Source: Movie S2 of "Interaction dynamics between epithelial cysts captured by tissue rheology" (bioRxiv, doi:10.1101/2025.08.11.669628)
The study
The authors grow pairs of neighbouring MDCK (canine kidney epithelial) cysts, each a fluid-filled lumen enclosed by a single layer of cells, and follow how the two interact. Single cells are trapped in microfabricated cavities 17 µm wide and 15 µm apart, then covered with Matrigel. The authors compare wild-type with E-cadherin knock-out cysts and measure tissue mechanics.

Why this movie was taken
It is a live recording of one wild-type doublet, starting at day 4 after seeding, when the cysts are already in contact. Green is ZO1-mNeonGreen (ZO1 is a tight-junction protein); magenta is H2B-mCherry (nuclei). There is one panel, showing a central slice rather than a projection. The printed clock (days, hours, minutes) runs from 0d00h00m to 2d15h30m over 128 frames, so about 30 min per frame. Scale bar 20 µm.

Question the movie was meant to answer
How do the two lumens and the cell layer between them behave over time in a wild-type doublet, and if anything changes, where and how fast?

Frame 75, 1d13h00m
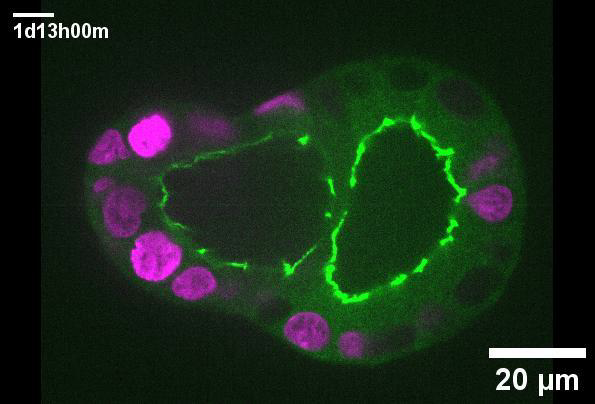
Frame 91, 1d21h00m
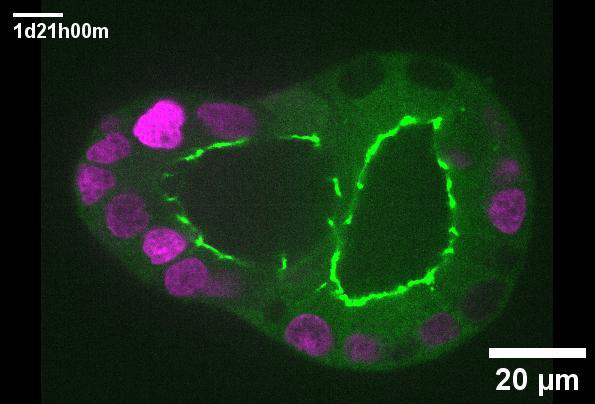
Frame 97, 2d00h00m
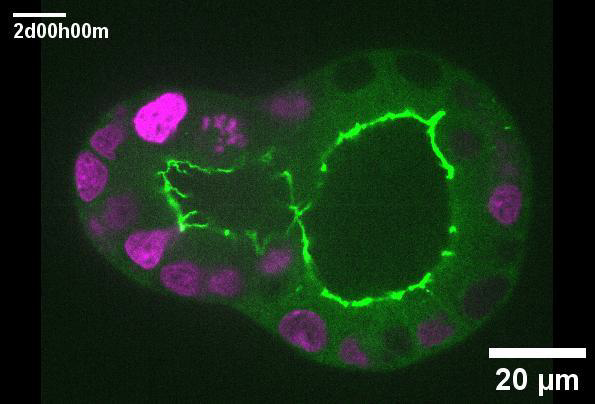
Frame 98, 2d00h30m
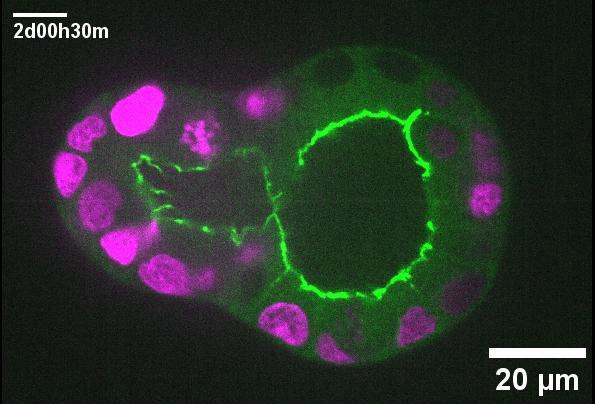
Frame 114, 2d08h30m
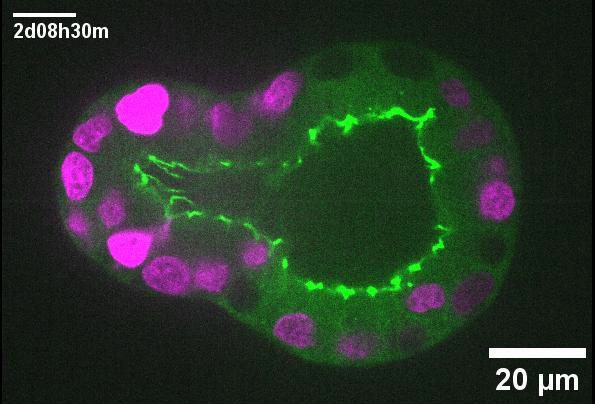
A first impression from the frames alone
Two-step fusion: lumen volume shifts from the smaller cyst to the larger about 4 h before the partition visibly opens. Seen: between frames 91 and 92 the smaller lumen's section falls from about 730 to 430 µm² while its neighbour's rises from about 670 to 970 µm². The outer contour barely moves and the partition bows toward the smaller lumen. The change then stalls for about 3 h with two lumens still drawn in the slice, and the gap appears only between frames 99 and 101. Established: fluid moves down a pressure gradient, and a bowed barrier normally bulges away from the higher pressure. Inference: a small pore or leaky seal equalised pressure first, and junctional remodelling opened the wide mouth later, when little driving pressure was left. Hydraulic connection and anatomical opening would then be separate steps, and pressure may drive only the first.

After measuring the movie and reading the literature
Neighbouring cysts seem to swap fluid before opening
In the one pair of touching kidney-cell cysts that could be followed, one cavity abruptly lost more than half of its cross-section while its neighbour gained almost as much, 4 hours before a gap appeared in the wall between them in the imaged slice; the cause was not tested.

The evidence is one event in one doublet (1 of 1 that could be tested). The tests that would settle its cause (3D volumes, a pore search in every plane, dye, pressure control) cannot be run on a single-slice movie.

What is seen: two touching MDCK cysts share a thin partition, and both lumens grow slowly for nearly two days. Between frames 91 and 92 the left lumen's section falls from 718 to 441 µm² and the right rises from 602 to 880 µm², 14 and 18 times the usual frame-to-frame scatter. Hand outlines give 729 to 445 and 656 to 902 µm². The outer outline changes by 0.1%, and nuclei correlate as across ordinary frames, unlike the true acquisition joins. Conservation is approximate: the summed area has fallen 11% by frame 97.

The direction needs correcting: the left lumen was the larger in section, though its cyst looks narrower. It first bulged against a flattened right lumen; afterwards the right is round and the left pleats.

The lag is real in this slice. ZO1 stays continuous along the partition through frame 99 and first breaks, by 3.9 µm, at frame 100, 4 h after the shift. A cruder barrier measure already drops at frame 92, a mouth in another plane is not excluded, and the gap follows the 97>98 join by 1 to 1.5 h. A mitotic cell beside the partition at frames 97-99 may have helped.

What is untested: flow, pore and pressure. Published pressure and viscosity make a pore of 0.2-0.3 µm radius sufficient, so an unseen pore is plausible. The leftward bow of the partition afterwards does not fit simple equalisation. That pressure drives only the first step remains conjecture.

The source paper uses this movie in Fig. 2H-I, but its stills skip the shift and it measures interface recoil; Fig. 4A shows a similar fused end shape and Fig. 4F fits recoil. It calls luminal volume changes negligible, which does not hold for this doublet's sections. The nearest opened paper, from the same laboratory, reports one lumen index rising while its neighbour's falls before MDCK fusion (PMC12238380). The reciprocal change is therefore a new case of a known kind; what is left is its abruptness, its approximate balance and the 4 h of continuous ZO1. No other movie opened could show repetition.

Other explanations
1. A wide mouth existed outside the plane from frame 92; the 4 h lag is only its arrival in this slice: about 30%. Still a hydraulic link, but it removes the two-step claim. For: single slice; gap seen soon after the 97>98 join; the source model (Fig. 4F) predicts a hole radius near 3.4 µm after 30 min; barrier level drops at frame 92. Against: in-plane ZO1 is continuous in frames 92-99, including frames 98-99 after the join.
2. Change of section without exchange (tilt or rearrangement in z): about 7%. For: no volumes; green correlation dip. Against: opposite areas, constant outline, stable nuclei, left pleating.
3. Left lumen leaks outside while the right grows independently: about 2%. Against: right gain of about 8,500 µm³ in 30 min is far beyond its growth in the previous day. A minor outward leak afterwards would fit the falling sum.
4. Focus jump, splice, bleaching or segmentation: about 1%; true joins look different and four outlining methods agree.
5. A mitotic cell in the wall beside the left lumen (frames 97-99) helps the visible opening: possible for step two; does not explain frame 92.

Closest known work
Nearest: PMC12238380 (Lu et al. 2025, Nat Commun, same laboratory; opened). Same: in MDCK cysts one lumen's index rises while its neighbour's falls in the period preceding fusion, attributed to luminal pressure breaking junctions. Left as new: an abrupt step (within 30-60 min) between two mature cysts, approximate conservation, and continuous ZO1 in the slice for 4 h afterwards. I did not see its Fig. 4c curves, so their abruptness is unknown to me.
PMC13571819 (review; opened by passages): describes lumen fusion by junction removal, and blastocyst coarsening by fluid draining between lumens; no two-step doublet fusion there.
PMC8445475 (hydro-osmotic coarsening; abstract only): pressure-driven exchange between lumens, different system.
PMC11744050 (mitosis and barrier leak; abstract only): bears on rival 5.
Searches found no closer report.

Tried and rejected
Watershed outlines leaked into the dim left epithelium; left areas from them were discarded. Luminal intensity as a mixing test (the fixed patches of a check touched the ZO1 line): left green rises 45>51>57, right falls 56>49, but out-of-focus haze changes with lumen size, so it shows nothing about mixing. The barrier level of a check separates closed from open by only a few grey levels and would not date the gap at frame 100, so ZO1 continuity, which detects the known open frames 101-108, was used. 'Smaller lumen empties into larger' rejected for lumen section: the emptying lumen was larger.

